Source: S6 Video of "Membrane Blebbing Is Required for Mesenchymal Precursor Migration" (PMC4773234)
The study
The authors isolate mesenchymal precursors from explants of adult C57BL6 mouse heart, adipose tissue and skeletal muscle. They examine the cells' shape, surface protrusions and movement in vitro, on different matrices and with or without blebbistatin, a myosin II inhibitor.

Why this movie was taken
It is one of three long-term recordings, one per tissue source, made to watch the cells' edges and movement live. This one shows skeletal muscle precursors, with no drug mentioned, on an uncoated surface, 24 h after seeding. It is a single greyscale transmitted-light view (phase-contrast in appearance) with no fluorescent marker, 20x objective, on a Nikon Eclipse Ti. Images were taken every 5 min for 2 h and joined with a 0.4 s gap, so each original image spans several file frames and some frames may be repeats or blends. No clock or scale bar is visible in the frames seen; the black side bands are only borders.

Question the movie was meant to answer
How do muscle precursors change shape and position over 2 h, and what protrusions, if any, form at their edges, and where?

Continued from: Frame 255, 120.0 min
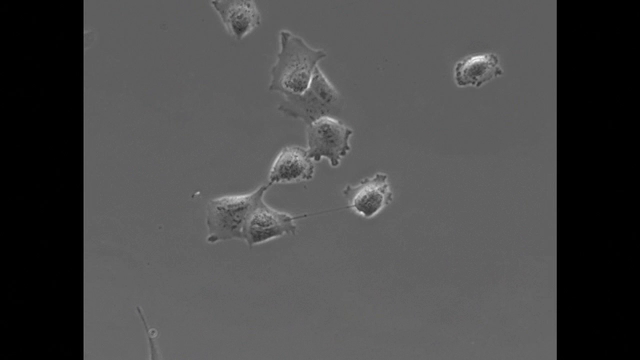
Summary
Muscle mesenchymal precursors pushed out edges, gripped the substrate and contracted, but these steps gave only slow travel. At 0 min most cells were polarized, and two pairs were joined by thick bridges. The lower pair separated from about 14 min and kept a thin, beaded link to 120 min. The upper pair's waist pinched from about 42 min, partly reopened, then broke apart by 66 min, leaving a bead on the new link where the waist had been. By the end one member's broad taper had nearly regained its partner. Myosin-driven contraction probably drew cytoplasm toward anchored ends.

The scalloped cell crept out of the cluster, knobbed end first, by about half its length. It lost its tether by 90 min and formed round, bleb-like lobes by 94.5 min. The tailed cell's body slid toward its neighbour by over half its length; its tail tip held until about 104 min. Neither release started a fast run: the scalloped cell's front kept creeping, and the tailed cell's stalled nucleus moved again. The isolated cell repeatedly reshaped yet drifted about a third of its length. Edges turned over much faster than bodies moved, probably because adhesions held opposing sides and no front stayed dominant.

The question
The movie answers this partly. Shape change is clear: cells taper, round up, spread and lose tails (0, 37.3, 70.9, 94.5 and 103.9 min). Position changes are slow and stay under one cell length; paired bodies mainly separate. Protrusions are knobs, short fingers, spikes and thin lamellae. They are commonest at free margins and outer ends, though spikes also arise beside links. The scalloped cell's knobs concentrate at its leading tip, while the isolated cell's change sides. The lobes at 94.5 min are the most convincing blebs. In the study's 5 s recording of the same cell type, similar dark round knobs swell and shrink within about a minute, which supports blebs here. Five-minute sampling without an actin or membrane marker cannot show that cycle or exclude ruffles. One field without a scale bar gives no absolute speed.

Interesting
1. The lower pair's link lasted over 100 min, its single bead nearly fixed while the arm toward the withdrawing body lengthened. The upper link's bead formed at the former waist. Both may be division bridges with midbodies; cultured fibroblasts take 2-3 h to separate (PMC5823655). Persistence is certain, identity is not. Record from before division, stain midbody proteins and tubulin, and cut the link by laser to test tension.

2. Members of different pairs touched by 70.9 min and shared a broad contact by 94.5 and 120 min; the scalloped cell also reached a pair member. These cells may tolerate or stabilize contacts instead of retreating. Contact is fairly certain, but adhesion is a guess because edges may merely overlap. Image cadherins with membrane labels, and score many collisions.

3. The isolated cell kept switching its protrusive side without neighbours, yet its body drifted mainly one way. Polarity may be intrinsically unstable on uncoated substrate, with a weak lasting bias. Both are clear, but this is one cell and the cause is unknown. Image myosin and actin every few seconds, with and without blebbistatin, on uncoated and coated surfaces.

